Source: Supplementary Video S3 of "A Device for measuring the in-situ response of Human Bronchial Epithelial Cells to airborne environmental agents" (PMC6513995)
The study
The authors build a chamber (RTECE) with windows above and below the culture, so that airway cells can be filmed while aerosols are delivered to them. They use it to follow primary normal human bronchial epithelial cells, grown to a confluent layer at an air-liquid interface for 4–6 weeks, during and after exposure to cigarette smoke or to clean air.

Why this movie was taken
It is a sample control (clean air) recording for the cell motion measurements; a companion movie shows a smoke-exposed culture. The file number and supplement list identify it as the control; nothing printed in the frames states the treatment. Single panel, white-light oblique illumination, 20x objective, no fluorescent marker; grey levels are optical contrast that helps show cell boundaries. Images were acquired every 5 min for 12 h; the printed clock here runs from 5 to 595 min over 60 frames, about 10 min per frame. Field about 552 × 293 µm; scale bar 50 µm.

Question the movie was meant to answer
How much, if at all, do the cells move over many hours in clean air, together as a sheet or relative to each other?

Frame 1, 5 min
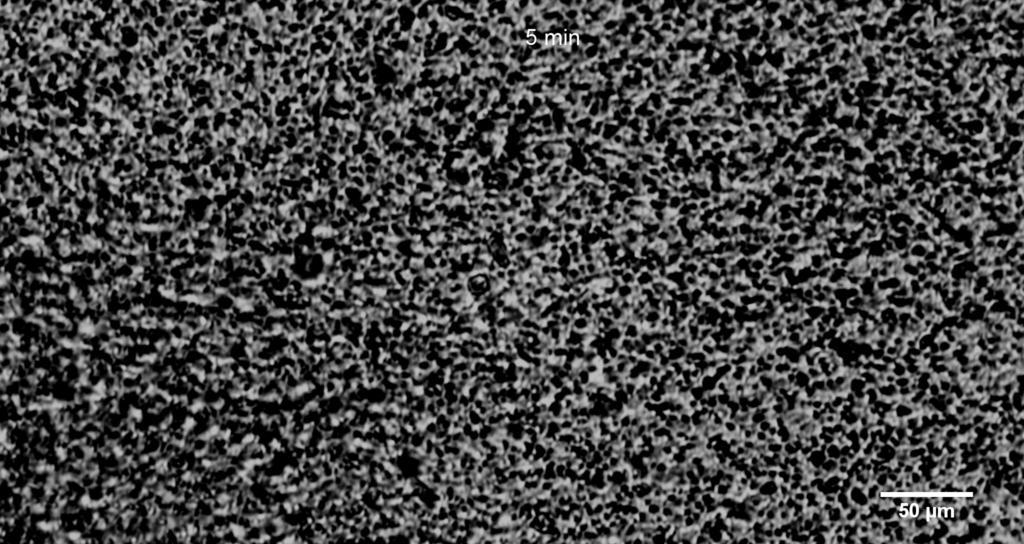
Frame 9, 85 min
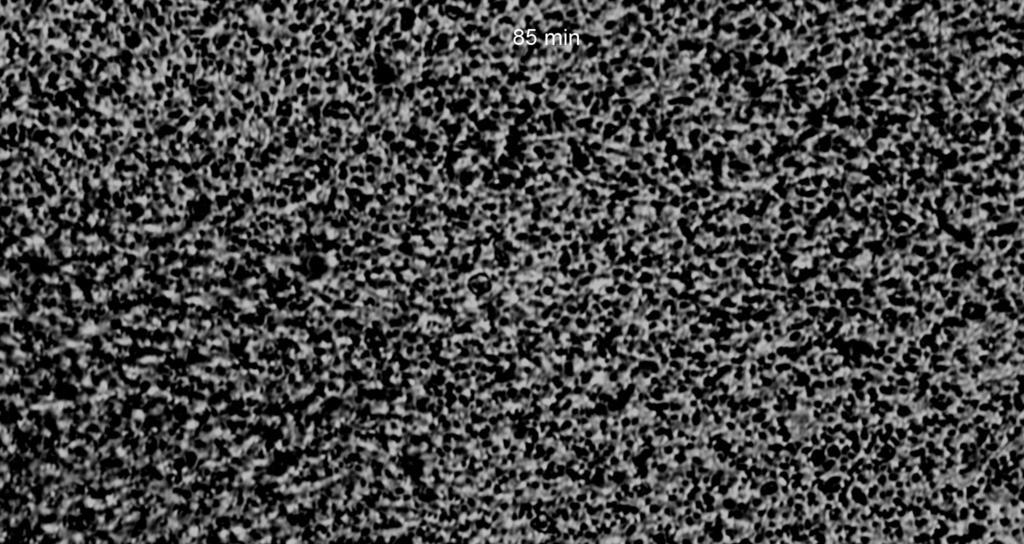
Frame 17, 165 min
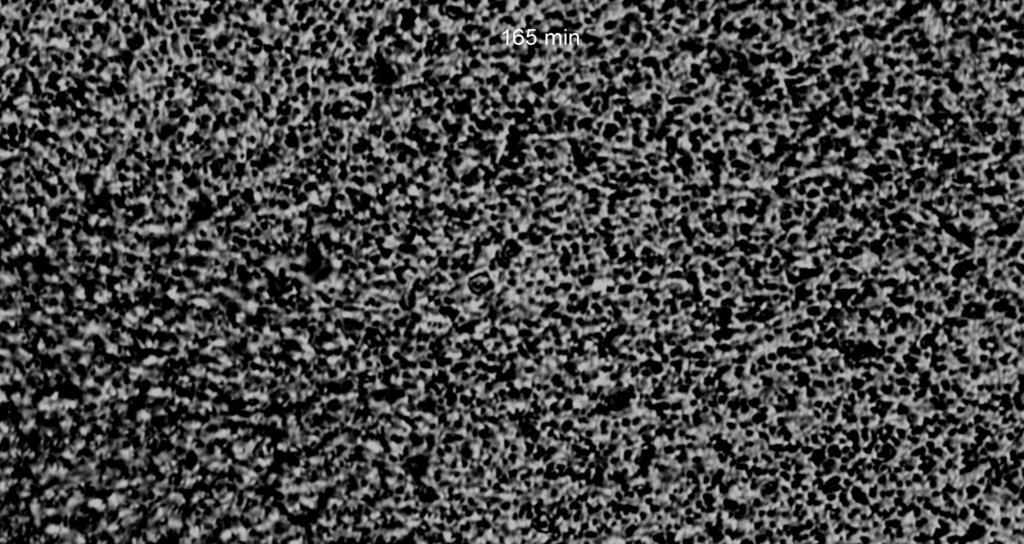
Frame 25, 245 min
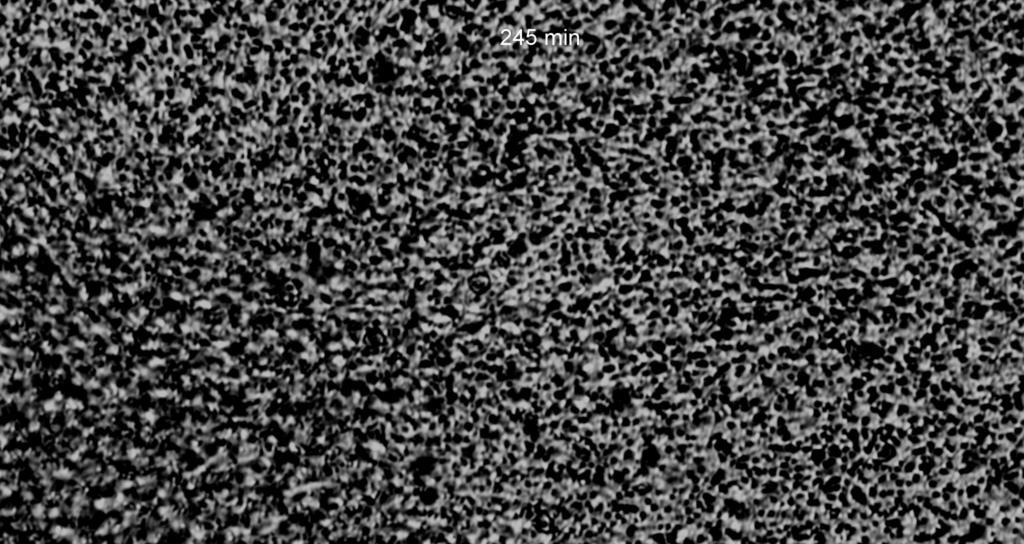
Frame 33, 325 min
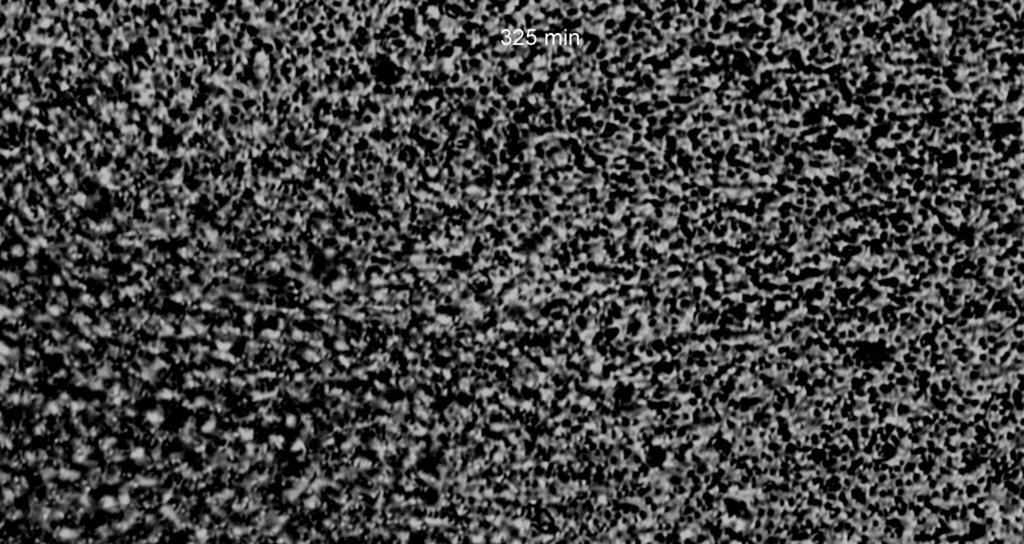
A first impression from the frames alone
One large body glides about 22 µm through a nearly still, confluent mosaic. The frames show this patch travelling toward the right at roughly 2–3 µm per hour while resolved neighbours move about 1 µm or less (notes, through at least 325 min). It darkens and fades but remains recognisable, and no wake or gap opens behind it. Healthy mature bronchial layers are normally jammed, so a passage of several cell widths is not expected. Inference: it could be an intraepithelial migrant such as a leukocyte-like contaminant, a basal or rare epithelial cell moving below the apical faces, a small cluster, or attached material sliding on top. Sideways displacement from focus drift under oblique light is a weak explanation for the whole path, because the early motion occurs with unchanged texture and the patch stays recognisable throughout.

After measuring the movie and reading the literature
Dark patch rides a slowly sliding sheet
One dark patch really drifts about 21 µm in ten hours, but it is not a lone traveller: the image overlays a motionless dot pattern on a slowly sliding layer, and the patch moves right along with that layer at close to its speed.

What cannot be settled comes first: no stain, focal stack or fiducial says which texture in this movie is the epithelium. That test needs new imaging. What can be tested is whether the patch travels alone.

The patch does move: 38 px, about 21 µm, averaging 2.2 µm/h, changing shape but recognisable. The claim that its surroundings are still fails. Ordinary window tracking makes neighbours look slow, but it gives only 4-6 µm for the patch as well. Kymographs show why: fixed and right-slanting stripes interleave across the field, and correlation has a peak at zero and another at 12 px.

Of 103 persistent dark minima, 34 moved at least 15 µm right and none left. Twenty-four moved 18-28 µm, 22 of them over 50 µm from the patch. A static, blurring, noisy null gave 0 of 103, and reversing time reversed the direction. Not all agree: 29 of 103 stayed still, and 40 lie between, where the tracker may swap textures. With the fixed texture subtracted and the patch masked out, the surroundings move at 2.35-2.49 µm/h. In four of five intervals they match the patch within 0.7 px per 90 min; in the first the patch lags by 1.7 px. Shuffled, static and synthetic controls behave as they should. I conclude the patch is a passenger, about 90%.

Every scored window (93 of 93, 94 of 94, from 96) moves right. The graded field argues against rigid stage drift. Focus is not wholly cleared: local speed correlates weakly with sharpness change (rho 0.30), though motion is present before sharpness falls. The one other raw movie, S2, also has a moving and a fixed component; its direction and speed agree with the authors' vectors. From this I infer, without proof, epithelium over insert membrane; sliding mucus over still cells, or upper over lower cells, remains open.

The source paper plots slow control motion, under 1.8 µm/h, and does not mention the overlay in what I read. The nearest opened paper, PMC10151827, reports 0.13-0.23 µm/h for jammed controls and 1.8-4.1 µm/h after stimulus. If the moving texture is epithelium, this one control would fall in the latter range, but n is one culture and identity is untested. What is left is a caution about a fixed texture under a moving one. The lone-glider claim should be dropped.

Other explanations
1. A lone migrant (leukocyte-like, basal cell, cluster) in a jammed layer. For: real displacement; early lag of 1.7 px. Against: co-moving surroundings and 22 distant features. About 4%.
2. Mucus or debris layer sliding over still cells. For: the most distinct moving items could be surface matter; the fixed mosaic could be cells; nothing in the movie excludes it. Against: only indirect, by analogy with S2. About 25%.
3. Upper cells sliding over still lower cells: same pixels as the leading reading; not separable. Counted within the remainder, about 8%.
4. Rigid stage drift over a fixed optical pattern. Against: displacement is graded, 2-10 px per 10 frames; S2 and S3 static means do not match (0.005 at zero shift). About 4%.
5. Focus drift with oblique parallax. For: local speed correlates weakly with local sharpness change (rho 0.30, p 0.004, 93 overlapping windows, so p is optimistic). Against: not with initial sharpness (rho 0.04); motion is present while sharpness is unchanged, frames 1-25. As sole cause about 4%; a contribution is possible.

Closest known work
PMC10151827 (opened, passages) is nearest: primary human bronchial ALI layers, jammed controls 0.13-0.23 µm/h, compressed 1.77, irradiated 4.10 µm/h. Same: collective motion of a mature layer. Differs: there a stimulus is needed; here one clean-air culture shows a moving texture at about 2.4 µm/h, of unproven identity.
PMC6513995 (opened): source; low but non-zero control velocity, no layer separation.
PMC7542457 (opened, passages): jammed controls essentially stationary; compression gives cooperative packs.
PMC7026004 (opened, passages): radiation unjamming.
PMC10397335 (not opened; abstract opening in search): PIV accuracy for collective motion.
Left as new: only the two-texture overlay in this movie and its pull on window correlation, a measurement caution rather than biology.

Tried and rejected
Raw PIV and forward-backward tracking: self-consistent, yet 4-6 µm for a patch that moves 21 µm; locked to the fixed texture. A check returned no output. Fixed optics pattern shared with S2: rejected. My earlier wording that the motion is steady from frame 1 and that its gradient does not follow blur is withdrawn: the patch is slower at first and there is a weak correlation with sharpness change. Dot density as proof of pores: weak. S2 raw correlation over 10 frames gives 0-3 px while the subtracted single-frame estimate is several px per frame, but late S2 correlation is low (0.15-0.3), so no claim about the paper's published velocities or late decline; the authors used another algorithm and full-resolution data.

